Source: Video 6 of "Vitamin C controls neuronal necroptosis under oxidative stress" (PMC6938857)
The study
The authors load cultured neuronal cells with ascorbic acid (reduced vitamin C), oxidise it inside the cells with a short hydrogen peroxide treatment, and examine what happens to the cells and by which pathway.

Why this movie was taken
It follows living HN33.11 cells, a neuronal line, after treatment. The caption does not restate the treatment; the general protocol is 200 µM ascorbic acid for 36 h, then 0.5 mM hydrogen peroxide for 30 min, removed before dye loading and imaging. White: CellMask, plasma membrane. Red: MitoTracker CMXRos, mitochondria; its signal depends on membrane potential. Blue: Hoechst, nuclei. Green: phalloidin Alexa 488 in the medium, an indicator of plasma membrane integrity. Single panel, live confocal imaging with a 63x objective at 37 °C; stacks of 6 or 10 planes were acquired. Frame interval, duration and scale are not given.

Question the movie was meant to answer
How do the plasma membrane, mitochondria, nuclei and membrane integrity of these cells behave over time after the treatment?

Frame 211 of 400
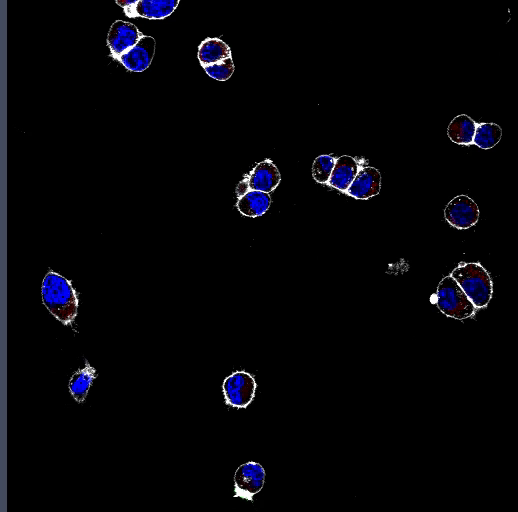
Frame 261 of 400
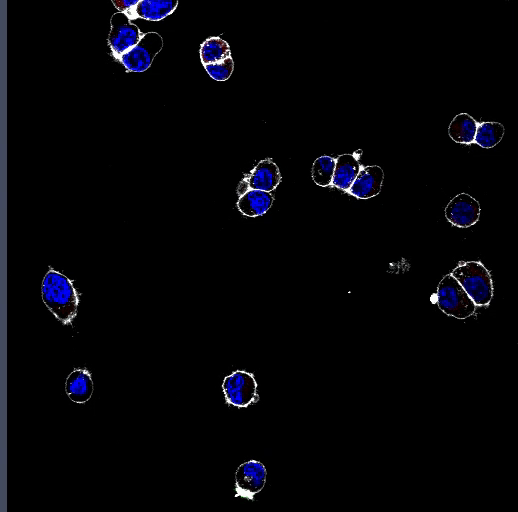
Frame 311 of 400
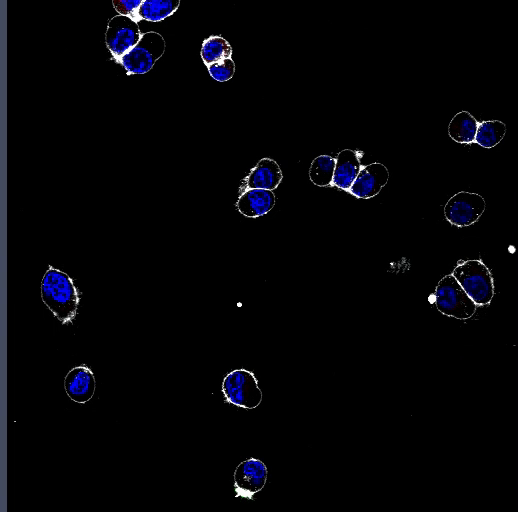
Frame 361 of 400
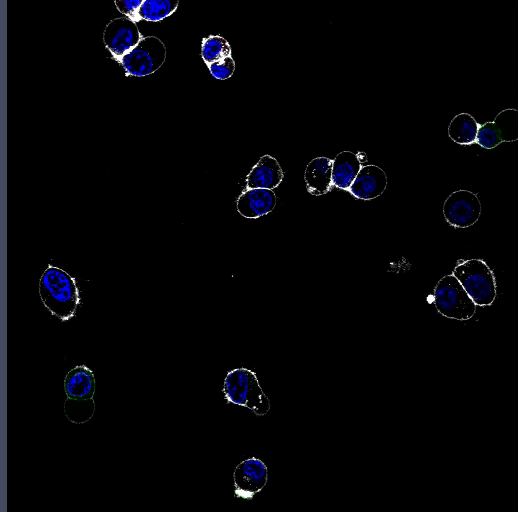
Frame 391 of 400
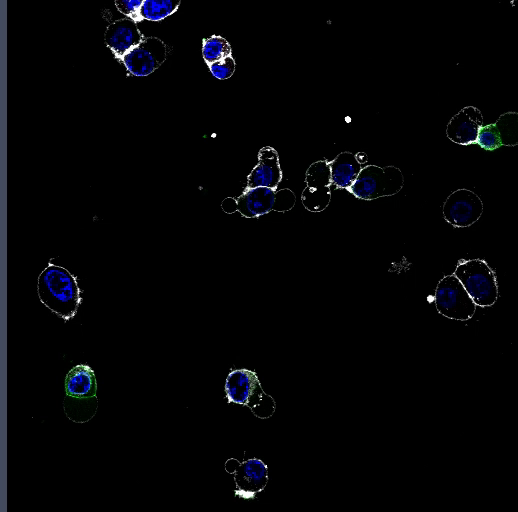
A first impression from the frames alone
Phalloidin marks an old cortex left across the bleb base, and the bleb stays inflated although the cell is already permeable. The frames show phalloidin first entering this cell as a large clear bleb appears at one end. By frame 391 phalloidin is strong in the cell body and along a sharp line across the bleb base, while the bleb is dim and still round. Phalloidin is known to bind F-actin, so the line is probably the former cortex with membrane peeled off it. A freely open tear should let the bleb collapse. Its persistence suggests, as inference, a small lesion that passes ions and small dyes but retains proteins, so colloid osmotic pressure keeps the bleb inflated.

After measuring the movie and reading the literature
Actin wall stays below a dying cell's bleb
In 1 of 5 leaky, bleb-bearing cells of this movie, and in one cortical neuron of a sister movie, a thin actin line is left across the mouth of a clear membrane bubble, which stays round although a small dye is already inside the cell.

The reader described a dying HN33.11 cell whose body fills with phalloidin, with a sharp line across the base of a large clear bleb, and proposed that the line is old cortex and that a small lesion keeps the bleb inflated. The second proposal needs graded probes and an osmoprotectant, the first an actin marker before rupture; none is available here, and no control movie was identified.

The observation itself holds. The movie has 40 real time points. Phalloidin in the body is absent to frame 350, appears at 351-360 with a small bleb, and then rises tenfold; the large bleb appears one time point after first entry. At the former cell edge, membrane dye falls from 76 to 13 units as phalloidin rises from 13 to 33, and the line lies 2-5 pixels from the earlier edge. The bleb rim carries membrane dye and little phalloidin. This is what membrane lifting off a cortex would produce. Against it, membrane dye returns at the base to 31 units by the end, perhaps by staining of the opened cell or bleed-through.

The feature is not general. Of five bleb-bearing, phalloidin-positive cells here, one has a sharp line, one a broad step and three no line, two of these having only just become permeable. One cortical neuron in mmc9 shows a thin gapped arc continuous with its cortex. In N2a cells (mmc7) the boundary measured forms by slow retraction of the actin-rich cytoplasm, which is a different process. Old cortex is therefore my best reading for two cells, at about 75%.

That a bleb can stay round on a permeable cell is seen: four time points in the HN33.11 cell, whose radius is near plateau and ends slightly smaller. Continued lengthening is clear in one of two cells measured, the N2a cell, from 25 to 75 pixels, of which 14 come from base retraction. In four of five HN33.11 cells the bleb came before detectable phalloidin, so the order in the reader's cell is the exception. A small protein-retaining lesion is plausible but untested; a lesion confined to the cell body or a merely slack membrane remains possible.

The source paper prints this cell (Fig. 5C, 330 min) and the neuronal arc (Fig. 5D, 250 min), using phalloidin as an integrity marker. Supplementary Fig. 6A was not seen as an image. Membrane detachment from cortex, osmotic blebbing after pore formation and persistent balloons on dead cells are known. What remains is a modest new example of known mechanics in two cells.

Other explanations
1. Overlapping cell edge in z: about 5%. Against: CellMask falls where green rises. A z-stack would settle it; the movie has one plane.
2. New actin assembled at the base: about 10-15%. The line is already in the old edge position at the first time point of the large bleb (365), but one interval is long (about 6 min, inferred), so it is not excluded.
3. Retraction of the actin-rich cytoplasm: the better reading for the N2a cell (edge x 590 to 574, sharpening slowly) and possibly for cell B's broad step; about 10-15% in cell A.
4. A slack membrane need not collapse through a tear: about 30% for cell A, whose bleb is near plateau; a poor account of the N2a bleb, which lengthens.
5. Lesion only on the body side, bleb membrane intact: about 20-25%; not excluded. Lumen signal is low but above outside.
6. Display effects: held frames do not cause the change. Clipped black level hides free dye in the medium, so lumen versus medium is qualitative only.

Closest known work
Nearest: PMC9337749 (opened at passages), bleb review: membrane separates from the cortex and actin-free cytoplasm fills the bleb; it also mentions actin assembly at the base. Same geometry; differs in being living, retracting blebs.
PMC13083957 (opened at passages): expanding blebs lack actin meshwork and macromolecules give osmotic drive; living DLD1 cells.
PMC9754625 (opened at passages): ballooned membranes and suppressed LDH release in pyroptotic macrophages with glycine or without NINJ1; another death route, which it says does not extend protection to necroptosis.
PMC6586354 (opened at passages): toxin-induced, necroptosis-linked blebs cut from 89% to 10% by 300 mM sorbitol; osmotic part known, no base line in passages read.
PMC5752838 (opened at passages): review proposing MLKL cation entry and osmotic rise for rupture.
PMC8293990 (opened at passages): osmotic pressure and cytoskeleton in pyroptotic astrocyte blebs.
PMC8720079 (abstract only): graded dextrans for lesion size in secondary necrosis, the test missing here.
Left as new: only the picture of phalloidin entering a live dying neuronal cell and outlining the cortex under a still-round bleb, in 2 cells. The mechanics are known.

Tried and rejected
Bleb segmentation by filled mask failed at frame 365 because the dim rim broke; circle fits used instead. Automatic base and rim finding in mmc7 failed before frame 158 and for the rim at 428; those values are not used. Circle fits for the cortical neuron failed from frame 264, so its bleb growth after entry was not measured. Cell B's bleb leaves the frame, so its size was not measured. Line as nuclear rim: rejected, two separate peaks. Line as a remaining membrane septum: disfavoured by the CellMask drop, though CellMask rises again later. Generality of the base line: rejected, 3 of 5 cells lack it. Searches 17-19, 24-26, 29-31 and 37 found no paper describing this image; title and abstract search only, so weak evidence.

